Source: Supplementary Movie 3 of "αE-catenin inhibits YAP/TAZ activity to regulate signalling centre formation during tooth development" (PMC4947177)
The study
The authors delete Ctnna1, the gene for αE-catenin, in the dental epithelium of mouse embryos (K14Cre; Ctnna1 fl/fl, "Ctnna1 cKO") and examine incisor development, including how the epithelium affects the neighbouring mesenchyme.

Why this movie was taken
It is the mutant half of an in vitro assay; another movie shows control epithelium. Mesenchymal cells from the first pharyngeal arch of E11 embryos carry H2B-GFP, so their nuclei are green. They were grown to a near-confluent monolayer on fibronectin-coated glass. Freshly isolated E12 Ctnna1 cKO dental epithelium, which has no GFP, was laid on top and left overnight to attach before confocal imaging. Single panel; the epithelium is not marked in the frames. Scale bar 100 µm. The methods give one image every 4 min for 24 h, but the file has 157 frames and its printed clock runs only to 2 min 36 s (apparently 1 s per frame), so the true timing is unsure.

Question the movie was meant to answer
How do the mesenchymal cells move and distribute over time in the presence of the mutant epithelium?

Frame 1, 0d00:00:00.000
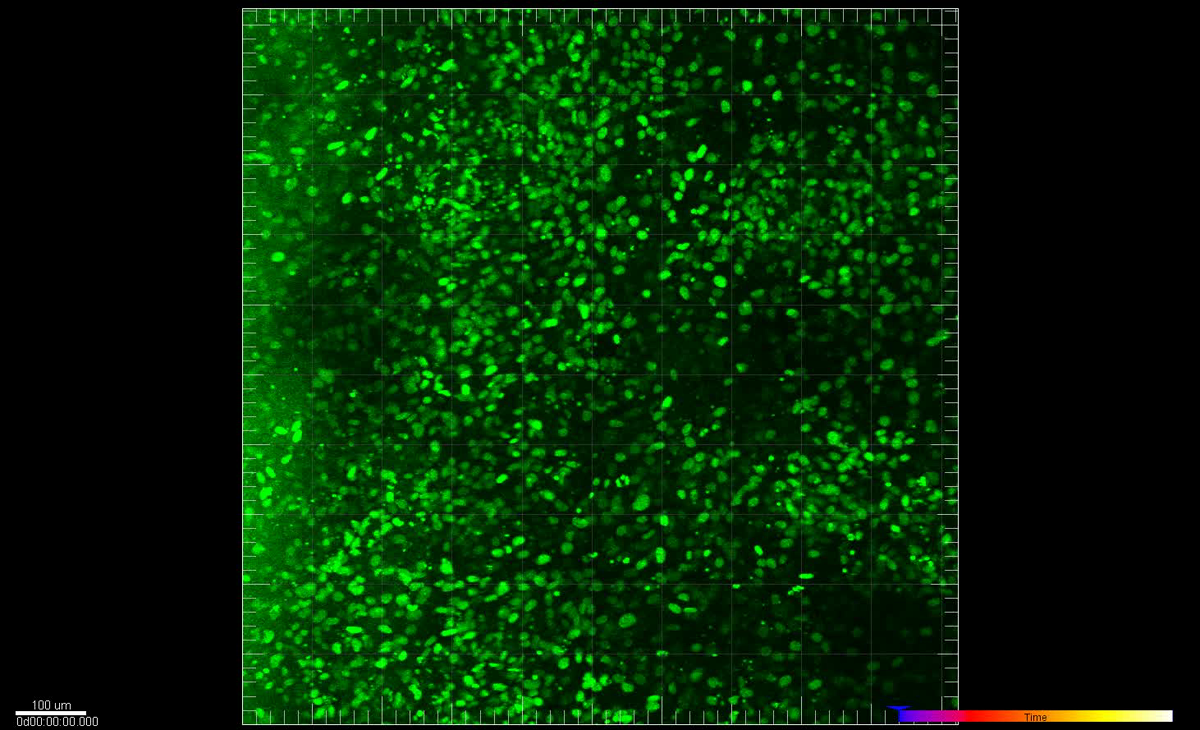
Dental mesenchyme normally takes its cues from the overlying epithelium: around E11-E13, epithelial signals such as FGF8 and SHH support its growth and survival, and FGF8 can draw mesenchymal cells together so that they pack beneath the tooth bud. The assay reduces this exchange to two parts, pharyngeal-arch mesenchyme with H2B-GFP on its chromatin, and an unlabelled explant of dental epithelium. The explant lacks αE-catenin, which couples cadherin-catenin junctions to actin and, in other epithelia, restrains YAP. The mesenchyme is the reporter: if the mutant epithelium still sends effective cues, the nuclei should shift toward it or crowd around it.

At the start the mesenchyme is a dense but uneven sheet. Mostly oval nuclei crowd in several broad patches separated by sparser areas, with no single compact condensation. Their long axes show no obvious shared direction across the field. Nuclei of differing brightness overlap, so cells probably lie at more than one depth. Small bright specks among them may be fragments of dying cells. The diffuse glow along one margin could be scattered light from thick tissue, but it cannot locate the epithelium. Because the tissues met overnight, this pattern may already include an early response, and one frame cannot show movement.

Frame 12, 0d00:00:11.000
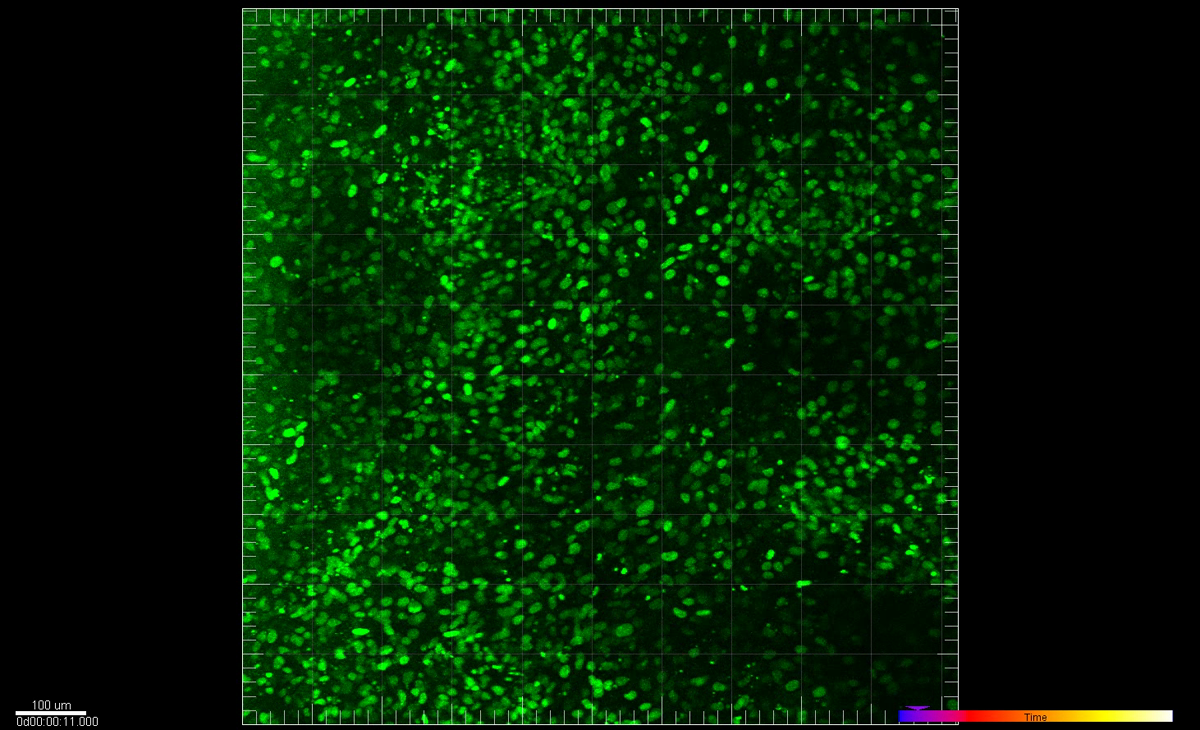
The mesenchymal cells are mostly staying with their neighbours, with no visible collective movement toward any one site. Apart from a small jump of the whole field at the first step, which is not cell movement, nuclei move about a quarter of a nuclear length, roughly 4 µm, without a common heading. The crowded patches and the sparse areas between them persist, and no patch clearly tightens or gains cells. Nuclei near the hazy margin look more distinct only because the diffuse glow fades, so this is not recruitment.

The cells are also dividing. A pair of compact, bright bodies in mid-sheet swells into two dimmer oval nuclei, as expected when sister chromatin sets decondense after anaphase, and elsewhere other nuclei condense into bars that split in two. The sheet is therefore proliferating while it holds its pattern.

If frames are 4 min apart, this covers about 44 min, short enough to hide a weak directional bias. The mutant epithelium has not visibly drawn cells together yet, but its unknown position leaves its signalling untested.

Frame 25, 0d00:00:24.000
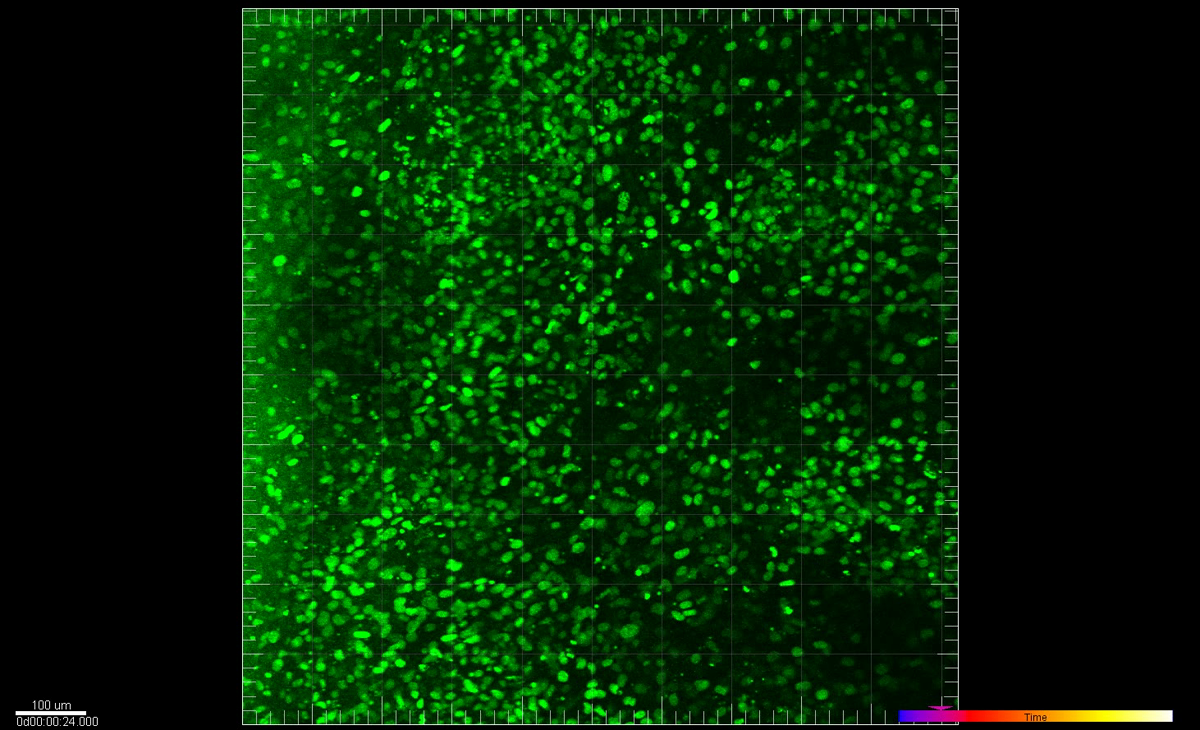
The mesenchymal cells are still jostling within the sheet, not streaming together toward a site. Two bright nuclei near the hazy margin show this: one shifts about half a nuclear length one way, while its neighbour moves a similar distance the opposite way. Such opposed, short steps fit individual crawling, with cells probably pulling on fibronectin and on one another, rather than a shared response to an attractant gradient.

Beneath this jostling the sheet stretches slightly. Averaged over hundreds of nuclei, cells toward its two ends draw apart along the hazy margin by about 9 µm across 1 mm, less than a nuclear length and the opposite of gathering; relaxation or spreading of the monolayer could cause it. Several nuclei also condense and split into daughters, so growth adds to the crowding without changing its pattern.

No patch visibly tightens and the sparse areas neither fill nor empty. If frames are 4 min apart, about 1.5 h have passed without a condensing response to the mutant epithelium. Weak or misplaced cues could explain this, but so could a response completed overnight. The margin glow has strengthened again, so its earlier fading was a fluctuation in background light, not a tissue change.

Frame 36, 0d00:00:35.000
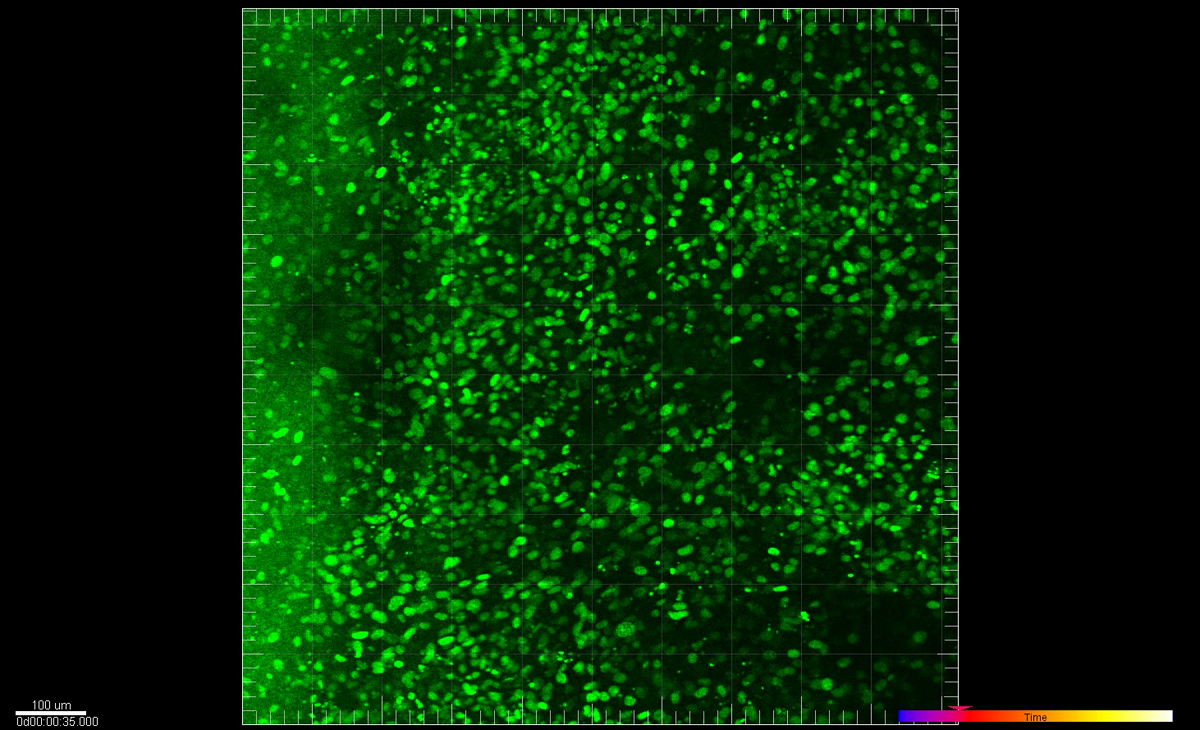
The mesenchymal cells are still mostly rearranging locally, but one small group has now drawn closer. In the dense patch beside the hazy margin, about ten nuclei that lay along a loose oblique band have turned and shifted into a compact knot, some with their long axes pointing inward like spokes. Cells pulling on shared contacts or matrix could produce this, perhaps by actomyosin contraction, though crowding at different depths could look similar. Because the knot involves so few cells and its surroundings have not visibly emptied, it is not yet a condensation comparable to that beneath a tooth bud.

Elsewhere, most nuclei move less than a nuclear length, the two ends of the sheet keep drawing slightly apart along the margin, and the sparse areas persist. One unusually large, round nucleus has a speckled interior, probably chromatin condensing before division. The margin glow reaches farther into the sheet, but it rises at the same frames in the film of the control culture, and bright nuclei within it hardly move. It is therefore background light, not advancing tissue or recruited cells.

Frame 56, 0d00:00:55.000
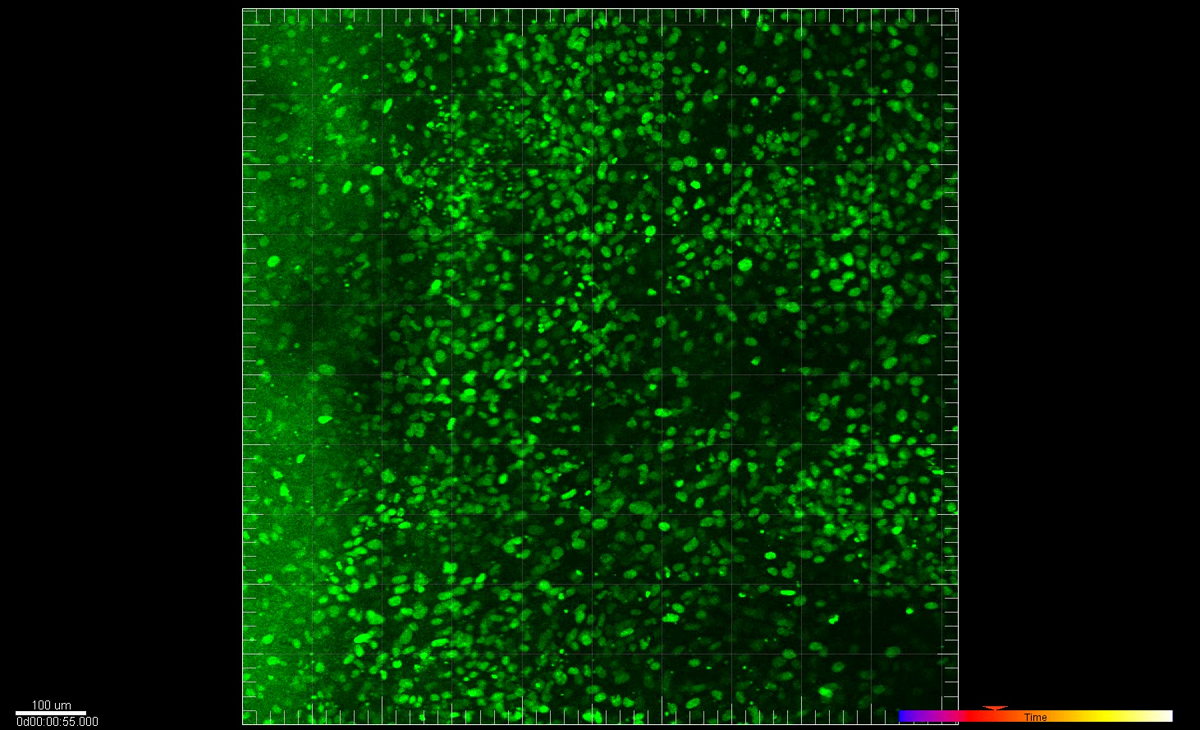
The small knot of mesenchymal cells did not grow into a condensation. It loosens, and its nuclei spread back into an oblique chain beside the hazy margin, with gaps opening between them. Contacts or pulling forces that briefly gathered these cells were probably not reinforced, although nuclei moving through different depths could exaggerate both the tightening and the loosening. The broad patches and sparse areas persist, so the mutant epithelium still draws no visible collective response, about 3.7 h in if frames are 4 min apart.

Cells nonetheless remain motile and keep dividing. One bright nucleus within the glow moves steadily into the sheet and along the margin, covering about 45 µm, or more than two nuclear lengths, so not all nuclei there hold still. A lone mover suggests individual crawling, not recruitment. The large speckled nucleus completes mitosis: its chromatin gathers into a bar-like metaphase plate, splits about five frames after condensation (roughly 20 min at 4 min per frame), and the two daughter sets move apart and begin to dim. This proliferation continues without the daughters or their neighbours clustering.

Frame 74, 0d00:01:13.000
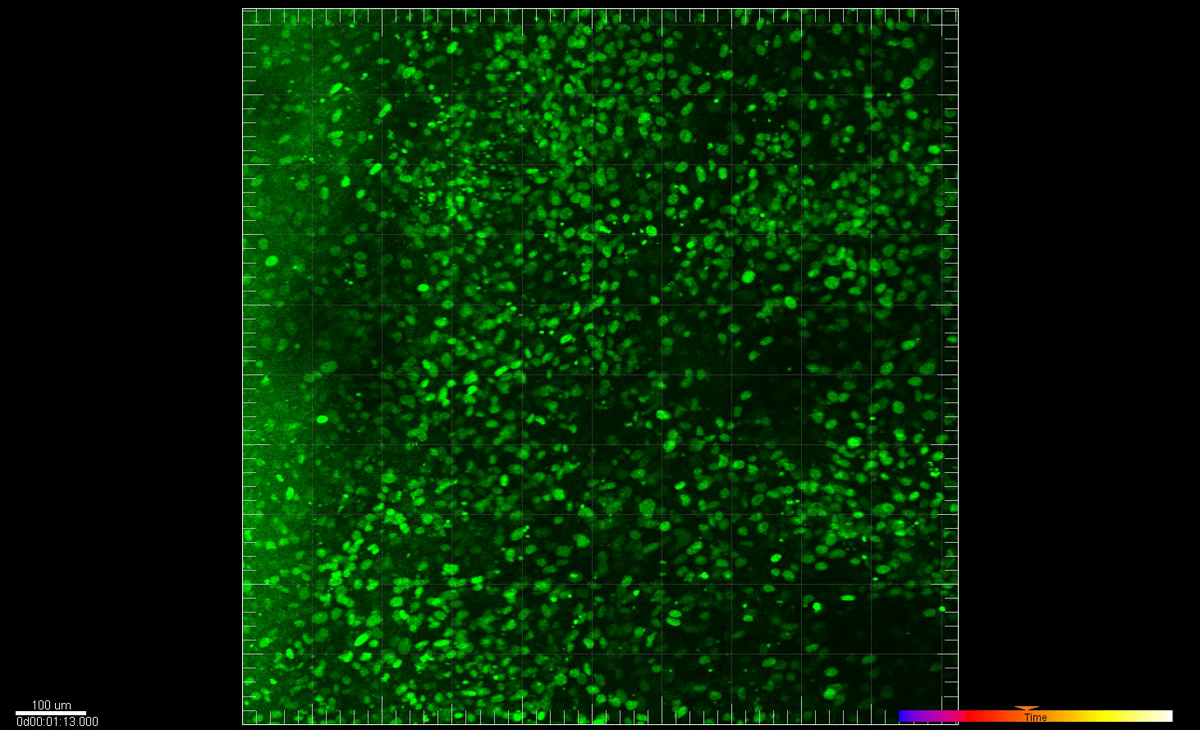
The mesenchymal cells still exchange places locally without gathering at a common site, although one travels much farther than its crowded neighbours. In the sparse area far from the hazy margin, a bright, elongated nucleus crosses almost 90 µm of open space, four to five nuclear lengths, moving away from that margin at about 5 µm per frame. Probably fewer contacts let this cell crawl over fibronectin with less restraint, so the near-standstill in the dense patches need not mean that the cells lack motility. A lumpy, compact bright body beside it only tumbles and shifts slightly the other way; it may be a dying or mitotic cell, not a second traveller.

The oblique chain beside the haze persists, its nuclei packing closely in places, but it neither recruits a visible stream of cells nor rounds up into a condensation. Bright nuclei within the haze are nearly stationary, including the earlier lone mover, while the haze itself withdraws with the background light. About 4.9 h in, if frames are 4 min apart, the mutant epithelium still elicits no visible collective response, though its position remains unknown.

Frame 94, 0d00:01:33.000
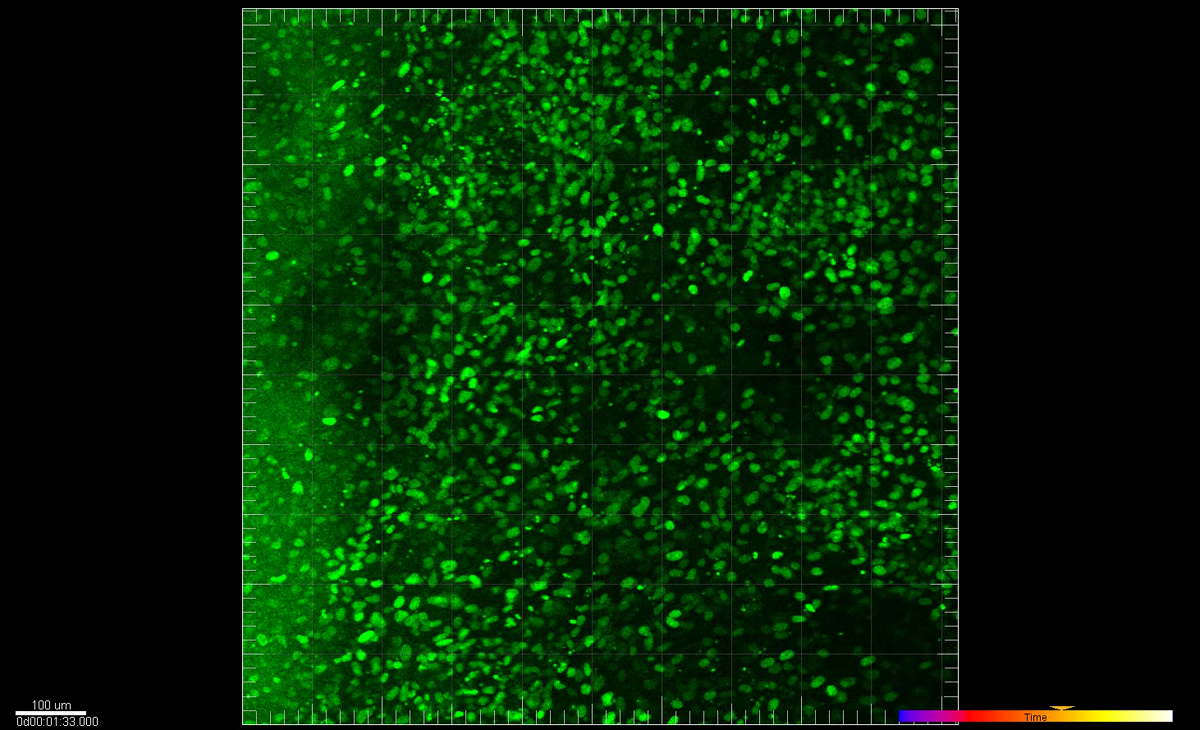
The mesenchymal cells keep crawling without holding a heading. The bright, elongated nucleus that had crossed the sparse area drifts back toward the hazy margin by about 25 µm, slightly more than a nuclear length, so its outward travel was not sustained. Turning back suits a search without a strong gradient, although contact with other cells can also redirect crawling mesenchyme.

Within the haze, three bright nuclei creep the other way, toward the sheet, by about half a nuclear length. Nuclei elsewhere show almost no net shift in that direction, so this is not whole-sample drift; neighbours tugging on these cells could explain it. The oblique chain thins slightly but keeps its line, and the dense patches neither merge nor tighten. The haze drops sharply and later returns, as it does at the same frames in the control culture's film, so it changes how many nuclei show beneath it, not how many cells are there. About 6.2 h in, if frames are 4 min apart, there is still no visible condensation.

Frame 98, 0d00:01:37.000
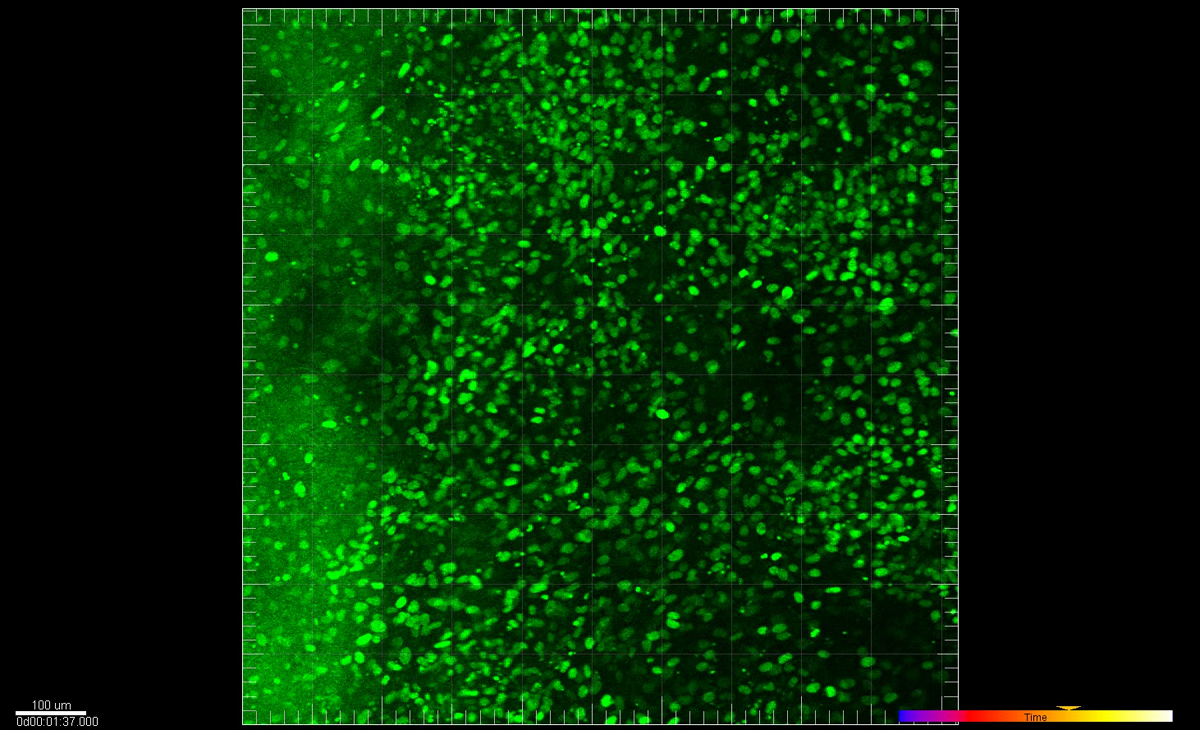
The mesenchymal cells beside the haze draw slightly closer again, but only along the lower part of the oblique chain, where nuclei close some of the gaps between them and end up nearly touching, lying obliquely side by side. The step is gradual and smaller than a nuclear length per cell. Local pulling through contacts or shared matrix could cause it, although the strengthening glow also hides gaps between nuclei. Since an earlier knot in this region loosened, this is probably another reversible rearrangement until it persists or gains cells.

The surrounding mesenchyme does not follow. The three bright nuclei in the haze, which had crept toward the sheet, are now almost still, so that movement was not kept up, and the dense patches and sparse areas hold their outlines. If frames are 4 min apart, only about 16 min have passed, too short to show a slow bias, but no wider gathering accompanies this packing.

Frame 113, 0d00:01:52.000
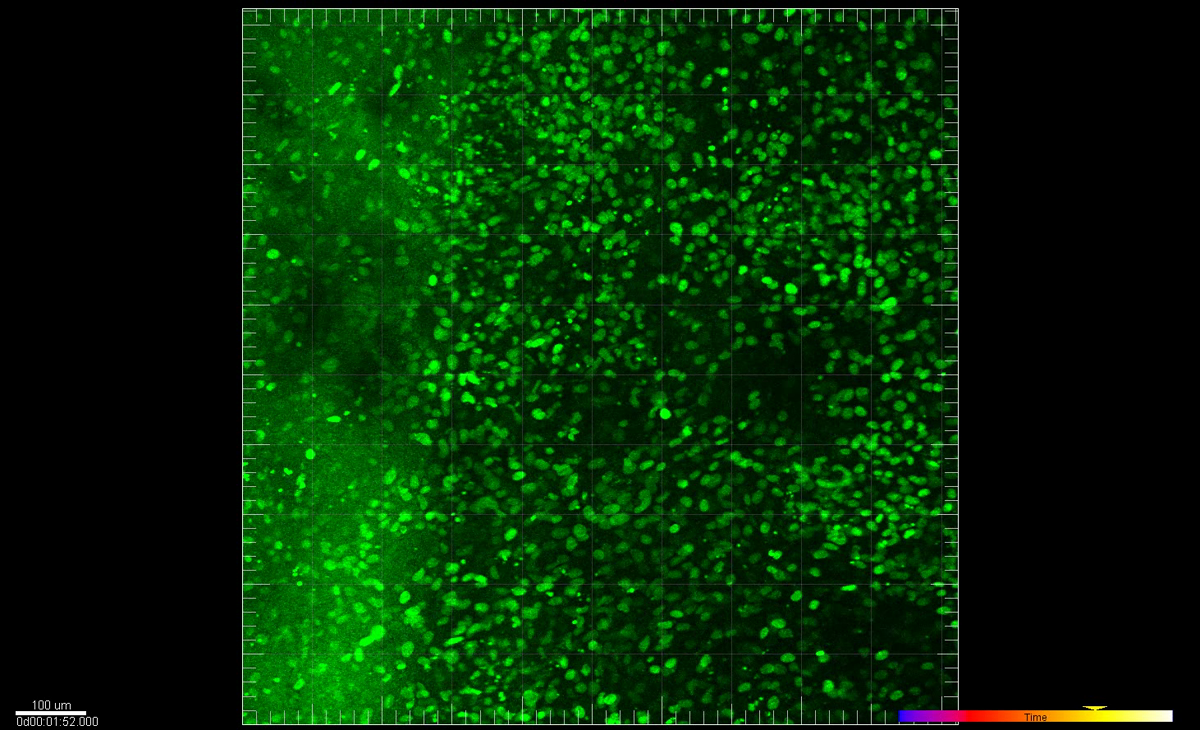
The renewed packing of mesenchymal cells in the oblique chain again failed to hold. Over several successive frames its lower part loses its ordered, side-by-side arrangement, and the nuclei end as a broader, irregular group. The chain stays roughly in place, so the cells probably rearranged locally as their contacts or pulling forces slackened. The haze now extends past the chain and hides some gaps, but it cannot by itself explain the changed spacing of the bright nuclei; it widens at the same time in the control culture's film, so it does not mark advancing epithelium.

At least one cell here is probably dying. In the haze beside the chain, a small bright body splits over a few frames into a cluster of about four round fragments that stays together, which looks like apoptotic breakup and not the paired sets of a division. Farther along the margin, one elongated nucleus in the haze slides more than a nuclear length while neighbours move much less, which suggests crawling by individuals. Near the chain's base, two bright nuclei come to lie against each other, possibly overlapping in depth, without gathering others.

The main dense patches and the mid-sheet sparse area persist, although the far sparse corner now shows more nuclei than at the start, so cells are evening out there, not condensing. If frames are 4 min apart, about 7.5 h have passed.

